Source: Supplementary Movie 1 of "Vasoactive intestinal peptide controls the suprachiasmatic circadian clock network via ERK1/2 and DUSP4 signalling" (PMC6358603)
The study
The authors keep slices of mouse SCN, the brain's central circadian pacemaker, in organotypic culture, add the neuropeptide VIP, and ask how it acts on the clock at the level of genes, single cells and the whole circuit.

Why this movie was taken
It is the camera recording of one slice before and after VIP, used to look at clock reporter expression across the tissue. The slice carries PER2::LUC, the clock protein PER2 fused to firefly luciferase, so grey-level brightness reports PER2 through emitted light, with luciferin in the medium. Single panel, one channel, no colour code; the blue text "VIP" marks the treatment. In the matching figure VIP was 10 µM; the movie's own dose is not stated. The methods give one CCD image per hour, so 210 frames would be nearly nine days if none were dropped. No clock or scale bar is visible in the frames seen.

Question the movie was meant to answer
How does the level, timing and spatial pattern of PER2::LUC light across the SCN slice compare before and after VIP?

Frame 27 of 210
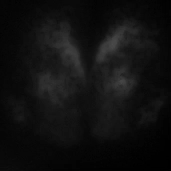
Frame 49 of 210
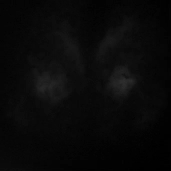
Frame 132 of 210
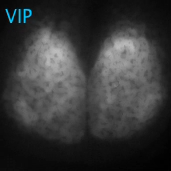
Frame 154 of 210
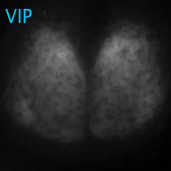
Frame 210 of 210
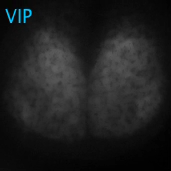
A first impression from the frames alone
The dorsomedial clock may never have been reset: the plateau after VIP falls where its next scheduled peak was due. Frames and notes: before VIP the cleft-side cells peak near frame 9 and repeat about every 24 frames. Carried forward, with a frame or two lost at the light jumps at 77 and 107, peaks are due near 103-104, 127-128, 151-152, 175-176 and 199-200. After VIP these cells dip early, hold a plateau until about 124-126, then peak near 150-153, 174-176 and 199. The kymograph shows a second dorsal brightening near 120-130. A peak riding on a falling VIP-induced level would look slightly early, so the plateau may be the first scheduled peak. Inference: the leading cells kept their phase through a VIP dose that moved the rest of the SCN by about half a cycle. This goes beyond the notes, which treat the plateau as part of the decay.

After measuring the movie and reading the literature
A clock patch kept time after VIP
After a dose of the peptide VIP that moved most of one mouse brain-clock slice by roughly half a day, a small patch on the inner upper edge of each half kept peaking within about two hours of its old daily schedule, although its rhythm became about ten times weaker.

The test that would settle this, VIP at several clock times, does not exist here. The stand-in, ventral tissue with the same early phase, failed below pre-VIP phase 10.5: once stray light is subtracted it has almost no rhythm. I have lowered the claim accordingly.

What is seen is firm within one slice. Before VIP the inner upper edge of each nucleus peaks about two frames before the centre. After VIP the bulk peaks near 142, 167.5 and 193, about half a cycle off its schedule, with a 25.6-frame period. The dorsomedial patches peak near 151, 175.5 and 200 with periods of 24.1-24.35, within two frames of their old schedule.

A region picked only by its pre-VIP phase gives the same answer, 2.0 and 2.1 frames early. By cell-sized spots, 9 of 13 dorsal early-phase spots are within 3 h of schedule, against 0 of 53 in the middle. Four of the 13 are not: three are 3-8 h early and one more than 8 h off.

The reader's key claim was that the plateau is the first scheduled peak. Those frames played no part in choosing the patches. Decline nearly stops at 121 and resumes steeply by 130; pixels that never clip show a real rise; a discrete maximum occurs in 61% of patch pixels, none of the bulk, and in 8 of 13 spots against 0 of 53. The raw maximum, 122, is early; detrended it falls at 126-127 against about 129 due. Removing bulk light brings the patch closer to schedule.

"Never reset" is untested. The patch responded, losing about nine tenths of its amplitude, and met VIP about two hours later in its cycle. VIP resetting is phase-gated, so a near-zero net shift is a close rival. At pre-phase 10.5-10.8, ventral tissue still followed the bulk after correction, favouring a regional difference, but dorsal spots there are mixed, 3 of 7 on schedule. Nothing here identifies cell type or receptor. The tips are outside the claim.

Fig. 1 shows the dorsal bright spot and a few opposed cells without saying that this region kept time; Figs 2 and 4 hold no regional phase. The nearest opened paper, PMC9543151, found dorsal cells unshifted after a light-cycle delay. What is left as new is the same split under bath VIP, in one slice at one dose time. Raw timestamps and more dose phases are needed.

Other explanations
1. Reset with a net shift near zero because of the phase at which VIP arrived (about 33%). For: the outcome changes sharply with pre-VIP phase near frame 10.5; the patch met VIP about 2 h later in its cycle than the bulk; the phase-matched ventral control fails below 10.5; the paper finds no ensemble shift at CT22, so VIP resetting is phase-gated. Against: droplet VIP still gave delays at CT14; ventral tissue at 10.5-10.8 follows the bulk; the period also stays near 24 h.

2. A mixture: most patch cells scattered or stopped and a minority kept time (about 17%). For: tenfold amplitude loss; 4 of 13 spots off by more than 3 h. Against: phase is stable across three time windows on both sides. It partly overlaps the best explanation.

3. A delay of nearly a full cycle, with a wave from the centre reaching the patch last (about 5%). For: right-tip cells peak between the two groups. Against: the maximum at 122-127 needs another cause.

4. A plateau of VIP-induced PER2 unrelated to the clock (about 3%). For: its raw maximum, 122, is early. Against: the detrended phase matches later cycles within about 1 h.

5. Artefact (about 2%). Clipping is gone by frame 120 in the patch, drift is 0.5 px or less, frames are not equalised in brightness, and bleed-through has the wrong sign.

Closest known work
PMC9543151 (opened by keyword) is nearest: after a 6-h light-cycle delay, PER2::LUC shifts are bimodal; ventrolateral neurons shift and dorsal neurons generally do not. Same split. Differs: there the cue was light in the animal, reaching dorsal cells second-hand. What is left as new is a dorsomedial patch on schedule when VIP bathes the whole slice.

PMC6358603 (opened; source): same recording; reports non-random phase disruption and phase scatter, not a region on its old schedule.

PMC3666084 (opened by keyword): Gq activation acting through VIP gives a 25-h period, low amplitude and "a specific reduction of the TTFL signal within the dorsomedial SCN". Same region; kept phase not reported in the passages read.

PMC7341843 (opened by keyword): describes an early "extreme dorsomedial lip", partly RGS16 cells. A possible identity only; no bath-VIP test of this region found.

PMC12915189 (opened by keyword): high-dose VIP pulses lower PER2 and act as a "universal resetting signal" in SCN slices. No regional exception in the passages read.

PMC3178639 (abstract only): shifted and unshifted electrical components in rat SCN after a 6-h delay; other cue and readout.

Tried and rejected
- Phase-matched ventral control: rejected as evidence below pre-phase 10.5, because the ventral rhythm vanishes after stray-light subtraction; kept, as weak evidence, at 10.5-10.8.
- The reader's wider group (whole cleft edge plus both tips): the right lower cleft edge follows the bulk (138/166/193) and the tips differ.
- Circular patch selection: addressed with a region chosen only from pre-VIP phase.
- Stray bulk light as the cause: subtraction moves the patch closer to schedule.
- Saturation: the rise survives in never-clipped pixels.
- Lost frames at 107: not resolvable. Observed light at 107 exceeds the prediction for 0, 1 or 2 lost frames in the three regions tested. One lost at 76-77 is supported. One at 107 is assumed; zero makes the patch 1 h earlier, two makes it 1 h closer to schedule.
- Movie 2: opened, wrong reporter.

